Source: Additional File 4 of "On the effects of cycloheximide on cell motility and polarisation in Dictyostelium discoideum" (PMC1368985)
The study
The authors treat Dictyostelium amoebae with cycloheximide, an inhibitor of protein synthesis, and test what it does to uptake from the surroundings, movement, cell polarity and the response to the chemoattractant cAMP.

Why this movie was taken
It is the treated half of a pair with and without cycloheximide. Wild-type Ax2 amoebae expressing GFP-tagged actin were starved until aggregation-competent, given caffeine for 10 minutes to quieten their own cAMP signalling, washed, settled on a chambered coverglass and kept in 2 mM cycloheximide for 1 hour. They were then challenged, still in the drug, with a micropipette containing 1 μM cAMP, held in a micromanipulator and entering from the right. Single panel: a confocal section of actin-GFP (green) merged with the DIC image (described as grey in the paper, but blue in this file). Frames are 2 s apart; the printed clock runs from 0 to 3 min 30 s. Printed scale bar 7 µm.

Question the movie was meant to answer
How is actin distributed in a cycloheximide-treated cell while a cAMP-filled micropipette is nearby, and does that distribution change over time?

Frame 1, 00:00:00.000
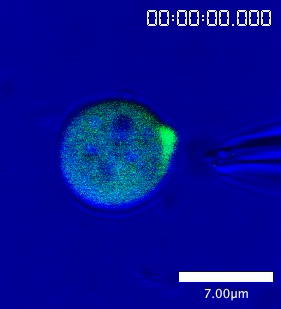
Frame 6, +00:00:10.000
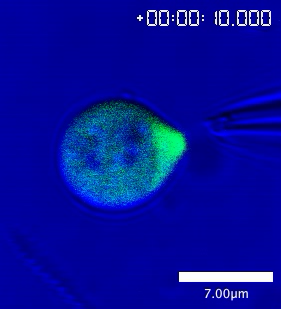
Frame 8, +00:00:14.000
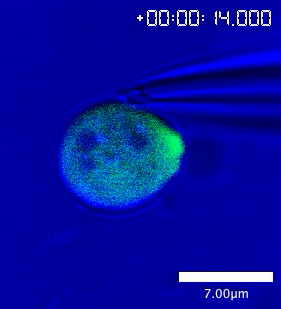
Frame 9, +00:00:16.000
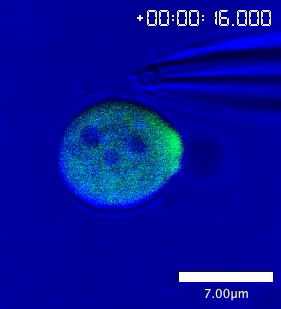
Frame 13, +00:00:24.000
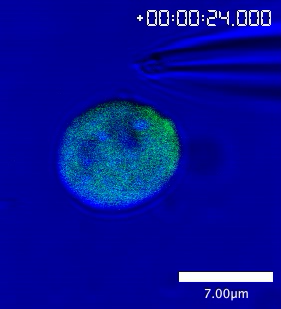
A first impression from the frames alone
Actin caps fire as discrete bursts separated by long silences, although the source stays close. Seen: a bright actin-GFP cap is present at 0:00 and gone, with its weaker follow-on patches, by about 0:40. A second cap starts at 1:46 and is largely dismantled by 2:06. A third starts at about 3:22 and is still present at the end. During the silences the tip is often only 2–2.5 µm away and nearly stationary, and neither later onset follows a new pipette move. The last two onsets are about 96 s apart. Known: cortical actin signalling in Dictyostelium can behave as an excitable network. Inference: in the drug, cAMP may bias where the network fires while an internal recovery process sets when, so a steady front is replaced by rare pulses. Three events cannot establish a rhythm, and the first began before recording.

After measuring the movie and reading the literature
Drugged amoeba makes rare, brief actin caps
In one image plane of one rounded amoeba whose protein synthesis is blocked, three brief actin caps formed on the side of a nearby attractant needle in three and a half minutes, with quiet gaps of about 80 and 70 seconds; what sets the gaps, and whether the drug causes them, is untested.

The tests that would decide the mechanism (fixed pipette, no cAMP, other focal planes, matched untreated statistics) cannot be run on these files. What follows describes one cell in one plane.

A Dictyostelium cell held in cycloheximide is round and does not crawl, yet it can still assemble actin towards a cAMP pipette. Here it does so in bursts. The brightest rim sector stands about 2.1 times above the interior in the first seconds, returns to background, rises to 2.12 at 112 s, returns again, and reaches 1.87 at the end. Quiet frames average 1.04 with SD 0.08. The two quiet spells last about 80 and 70 s, with near-uniform actin in the raw frames. All three caps lie on the pipette half. Bleaching halves the signal but is corrected by the ratio.

The claim that neither later cap follows a pipette move holds for one of two. Before cap 2 the tip stayed within about 0.4 um for more than 20 s, and the cap lost about half its excess before the next large move. Before cap 3 the tip stepped about 0.75 um closer at 194 s; the outline changed in that frame, 8-10 s before the cap. Cap 1 faded as the pipette was swung away. Still, only one of five moves after cap 1 was followed promptly by a cap. Moves do not explain all the timing and cannot be excluded from it.

Other movies give mixed support. One of three other drugged movies, ABP120, has a silence of roughly 110 s with a near pipette, judged by eye. The CRAC and PI3K movies do not: their longest gaps are 20 and 10 s. These are different cells and reporters, and the pipette moved more often. Neither untreated movie shows a clear equivalent, but they were not matched.

The best reading is rare, self-limiting protrusion biased by cAMP. Published untreated cells start a pseudopod at 14% per second; two onsets in about 150 quiet seconds is slower, though two events leave the factor very uncertain. Random starts at a low rate would give such gaps, so the gaps are no evidence for a recovery timer. Excitability is established in this organism, but published actin oscillators run at 10-13 s, and nothing here measures refractoriness. Whether the drug causes the slowness is untested.

The source paper prints this cell's caps at 0, 8, 116 and 208 s, weak rim signal at 30 s and dim foci at 300 s. It describes rapid reorganisation but, in the text read, not the silences. The modest point is that stills chosen at active times hide an intermittent response.

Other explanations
1. Caps follow changes in cAMP delivery (moves, leaks, flow), about 27%. For: 1 of 2 recorded onsets (cap 3) follows a tip step by 8-10 s, within the lag estimated by eye in CRAC+CHX and PI3K+CHX (about 8-20 s); cap 1 ends as the tip leaves. Against: cap 2 has no larger move for over 20 s; 4 of 5 moves are not promptly answered. Leak and clogging cannot be seen.
2. Excitable network with a long recovery time (the reader's reading), about 15%. For: fast rise, slower decay, directional bias; dim foci again at 300 s in Fig. 3H. Against: one onset interval only; published actin oscillators run at about 10-13 s (PMC4758609); recovery is not tested.
3. Caps continue outside this section, about 10%. For: one plane; outline and centroid change before both later caps. Against: actin in the section is near-uniform in the silences and the caps are wide in-plane.
4. Bleaching or phototoxic decline, about 3%. Signal halves, but contrast recovers to at least 1.87x at the end.

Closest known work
Nearest, opened by keyword: PMC7725310. Same: self-limited protrusions whose starts are random first-order events (14% per second without a pseudopod). Differs: untreated moving cells, faster. Left as new: two long gaps in one drugged rounded cell near a cAMP pipette.
PMC1368985 (source, opened to the start of Methods): same cell and caps; gaps not reported.
PMC3096608 (opened by keyword): self-generated pseudopod cycle modulated by attractant; no drug, mainly a model.
PMC6432713 (opened by keyword): Ras/PIP3 excitability with a refractory period, in latrunculin plus caffeine; notes stationary PIP3 domains in gradients.
PMC4758609 (opened by keyword): actin oscillators of about 10-13 s; much faster.
PMC2951443 and PMC3838899 (biased excitable network; cytoskeletal oscillator): tried, not in the open collection, so the closest theory papers were not read.

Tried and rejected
A rhythm: one onset interval; Fig. 3H's 300 s frame cannot supply a second because its onset is unseen. A bleaching or display artefact: rejected by within-frame normalisation. Strict pipette triggering: rejected for cap 2 and for 4 of 5 moves, kept open for cap 3. Segmentation of ABP120+CHX failed and a check's fixed-mask map is distorted by DIC and sample shift, so that movie is judged by eye. Tracker positions for frames 21-32 are wrong and not used. The MP4 time base (2.5 file frames per second) was inferred by matching Fig. 3.

